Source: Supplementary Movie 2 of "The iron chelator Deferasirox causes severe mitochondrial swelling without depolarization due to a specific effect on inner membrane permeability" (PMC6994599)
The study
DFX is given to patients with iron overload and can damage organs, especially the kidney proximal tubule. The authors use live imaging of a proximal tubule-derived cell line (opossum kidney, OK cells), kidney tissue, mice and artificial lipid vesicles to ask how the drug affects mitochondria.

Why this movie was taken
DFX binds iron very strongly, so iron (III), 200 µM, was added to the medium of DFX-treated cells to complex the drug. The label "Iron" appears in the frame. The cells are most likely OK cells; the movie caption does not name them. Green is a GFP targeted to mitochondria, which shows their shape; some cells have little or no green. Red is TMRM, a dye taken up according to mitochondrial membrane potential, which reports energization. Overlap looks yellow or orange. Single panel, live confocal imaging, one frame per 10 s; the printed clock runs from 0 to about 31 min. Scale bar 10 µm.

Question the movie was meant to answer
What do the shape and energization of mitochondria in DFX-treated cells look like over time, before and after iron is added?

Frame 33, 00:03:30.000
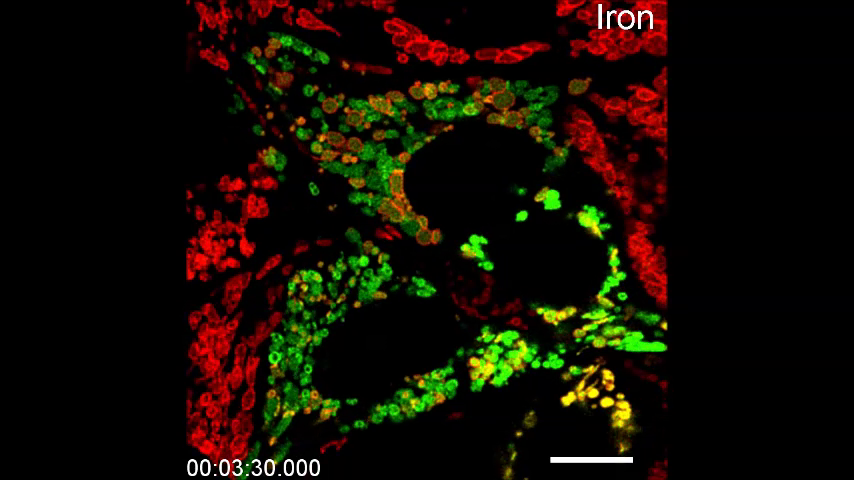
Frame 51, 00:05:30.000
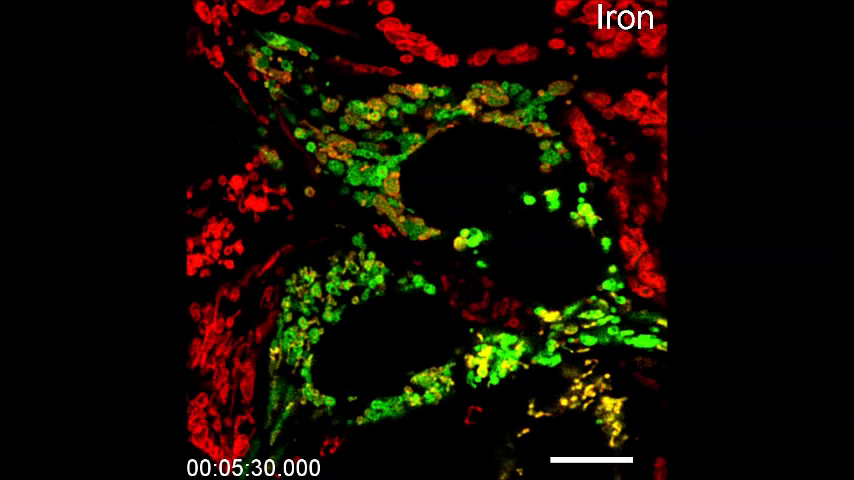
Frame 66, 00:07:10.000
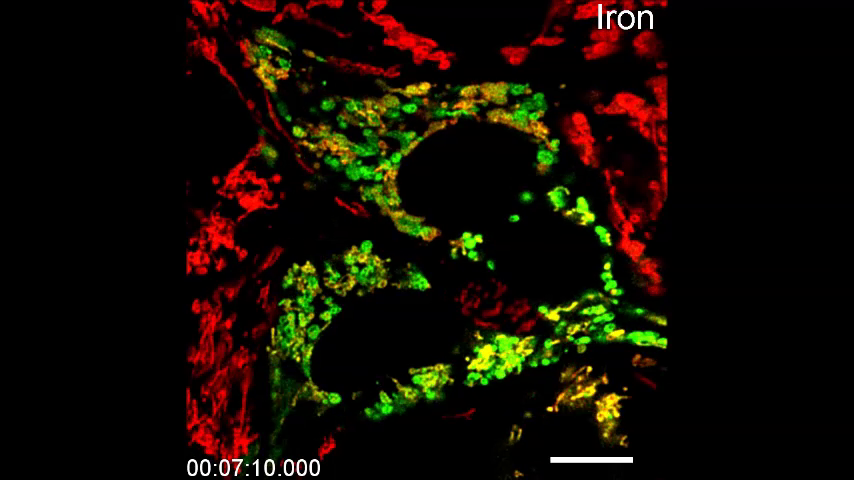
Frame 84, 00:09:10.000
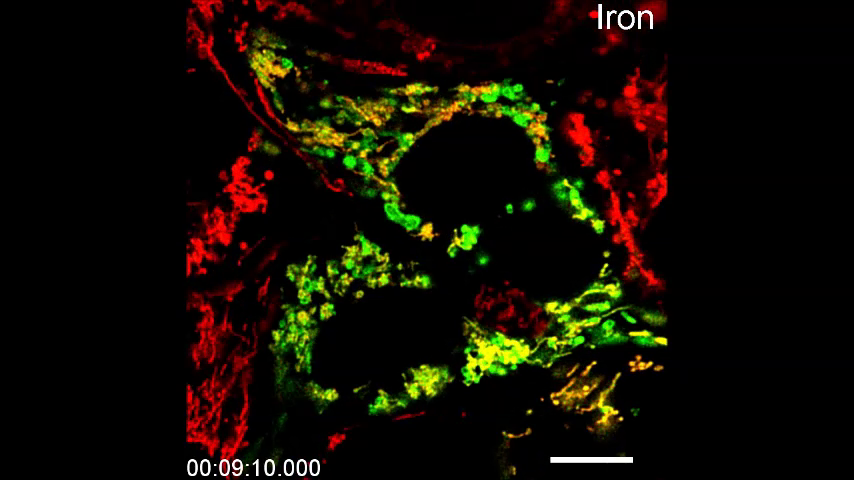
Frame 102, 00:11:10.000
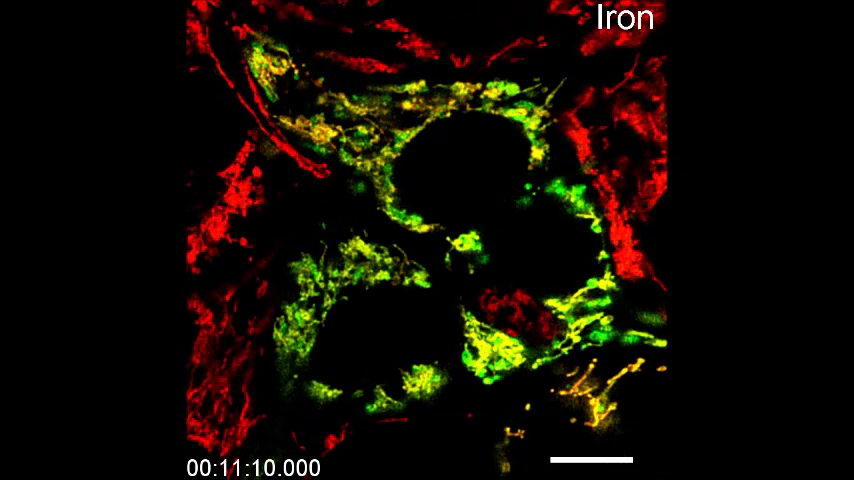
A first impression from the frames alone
Depolarization strikes adjoining cells in the same minute or so, several minutes into recovery, then reverses. After most swelling had begun to reverse, the GFP-negative cell above apparently lost its thick TMRM-bright mitochondria within about 30 s near 8 min. Diffuse TMRM filled its cytosol, and thinner TMRM-bright mitochondria returned by about 11 min. Large bodies along the upper cell's nuclear edge lost TMRM relative to GFP between about 7.2 and 8.7 min, and hazy TMRM appeared in the side neighbour at about the same time. The timing and contact suggest a shared trigger, such as a calcium or metabolite signal passing between coupled cells, or a synchronized permeability transition during re-energization. The collapse is not simply delayed drug action, because it follows partial recovery and reverses. A brief focus change around 8 min could contribute, and three cells cannot establish propagation.

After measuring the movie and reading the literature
One recovering kidney cell briefly loses mitochondrial charge
While drug-swollen mitochondria were recovering after iron was added, 1 of roughly 9 cells in a single movie discharged nearly all its visible mitochondria within about 20-30 seconds, spilling the voltage dye into its cytoplasm and nucleus, and recharged over the next few minutes; why is unknown.

The cause cannot be tested in this movie: it has no calcium, ROS or volume reporter, no inhibitor, no iron-free or low-light control, and no other movie carries a potential dye. What can be tested is whether three adjoining cells lost TMRM together at about 8 min, as the first reader thought. One of the three did; roughly nine cells are in view.

That cell, GFP-negative and at the top, keeps thick, bright mitochondria until 7:40. Over 20-30 s nearly all lose their dye, right and centre first and a left clump last. The cytosol then fills with diffuse TMRM and the dark nucleus turns faintly positive: median red 4-6 from 8:10 to 8:40, never above 1 outside the event, with green at zero and the next nucleus dark. Neighbours stay sharp and registered to within 0.4 px. The authors obtain the same redistribution with FCCP (Fig 1e,f). Cytosolic dye clears by about 9:20 and thin, bright mitochondria return by about 10-12 min. A search of all 31 min finds only this episode. Some measurements complicate it: red in this cell was already falling from 6:30, so some mitochondria dimmed or left the plane earlier, and a few bright bodies are visible by 8:20.

The upper GFP cell loses TMRM only in some swollen bodies at two nuclear edges, at about 7-8.5 min, with no nuclear fill. Such losses were commoner in the first three minutes. The side neighbour stays bright overall; two patches dim near 8 min without a rise in diffuse signal, and its haze was present by frame 58. Coincidence is the simpler account, although weak coupling is not excluded.

The best reading is a reversible depolarization of one cell. That it arose within the cell is inferred. A light- or ROS-driven permeability event is plausible, as is a calcium or energy crisis. The paper's cyclosporin and calcein tests address swelling in the drug, not recovery.

The paper uses the movie only to show that shape recovers, and nothing I read or opened reports the episode. The nearest known result is whole-cell potential waves in heart cells; only the setting is new. Its modest value is a caveat: one cell did depolarize during recovery. Testing it needs more fields with a calcium reporter, cyclosporin A, z-stacks, lower light and an iron-free control.

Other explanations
1. Shared trigger passing between coupled cells (first reader). For: upper-cell edge organelles lose TMRM at about 7-8.5 min, 6 tiles at 6:30-7:30, and patches of the side cell dim at about 8 min. Against: organelle losses were commoner in the first 3 min, no second whole-cell collapse, no nuclear fill elsewhere. Not excluded. About 0.1.

2. Focus change or mitochondria leaving the plane. For: total red was already falling before the fill. Against: diffuse and nuclear dye appear, neighbours stay sharp and in register. As sole cause about 0.05; as a contributor to the earlier decline, likely.

3. Calcium transient or energy-supply failure in that cell. Not measured. About 0.25.

4. Plasma-membrane depolarization or transient permeability. Cytosolic dye is gone by about 9:20, before mitochondria fully reload. It cannot alone give an FCCP-like cytosolic rise but may accompany it. About 0.1.

5. Local DFX or iron heterogeneity. Does not explain abruptness in one cell. About 0.1.

6. Bleaching. Rejected: one cell only, and reversible.

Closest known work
NEAREST, opened: PMC2813265 (passages): ROS-coupled depolarization waves and oscillations across one cardiomyocyte's network, up to the neighbour's border, including laser-triggered near-total collapse; about 22 µm/s. Same: whole-cell, ordered, reversible in the oscillating form. Differs: heart cells, applied flash or oxidative stress, no swelling. Left as new: only the setting, one kidney cell during recovery from deferasirox swelling.

PMC6994599 (source, opened): same cells and drug; slow single-organelle loss and FCCP-forced collapse, no spontaneous reversible collapse described.

PMC4244163 (opened passages): light-induced, CsA-sensitive reversible TMRM flicker in myotubes; domains of about 6 µm², no sustained redistribution.

PMC3587568 (opened passages): cytosolic TMRM waves entering nuclei in some neurons; micromolar dye, ending in apoptosis.

PMC13192729 (preprint, opened passages): induced swelling and depolarization in living cells; no collapse during volume recovery in the passages read.

Search openings only: PMC8278022, PMC3473031, PMC7519669, PMC5282523.

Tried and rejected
Focus loss and drift: registration and neighbour sharpness unchanged.
Duplicate frames: every third, removed.
Saturation: under 1% of red pixels; cannot create a fill.
Similar events elsewhere: the detector finds only this one, and does find the visible case; weaker events could be missed.
Synchrony of GFP-cell organelles: no burst at 8 min.
Side-cell collapse: floors flat or falling, haze present by frame 58, though two patches dim near 8 min.
Propagation speed: not claimed; the front crosses in two to three frames.

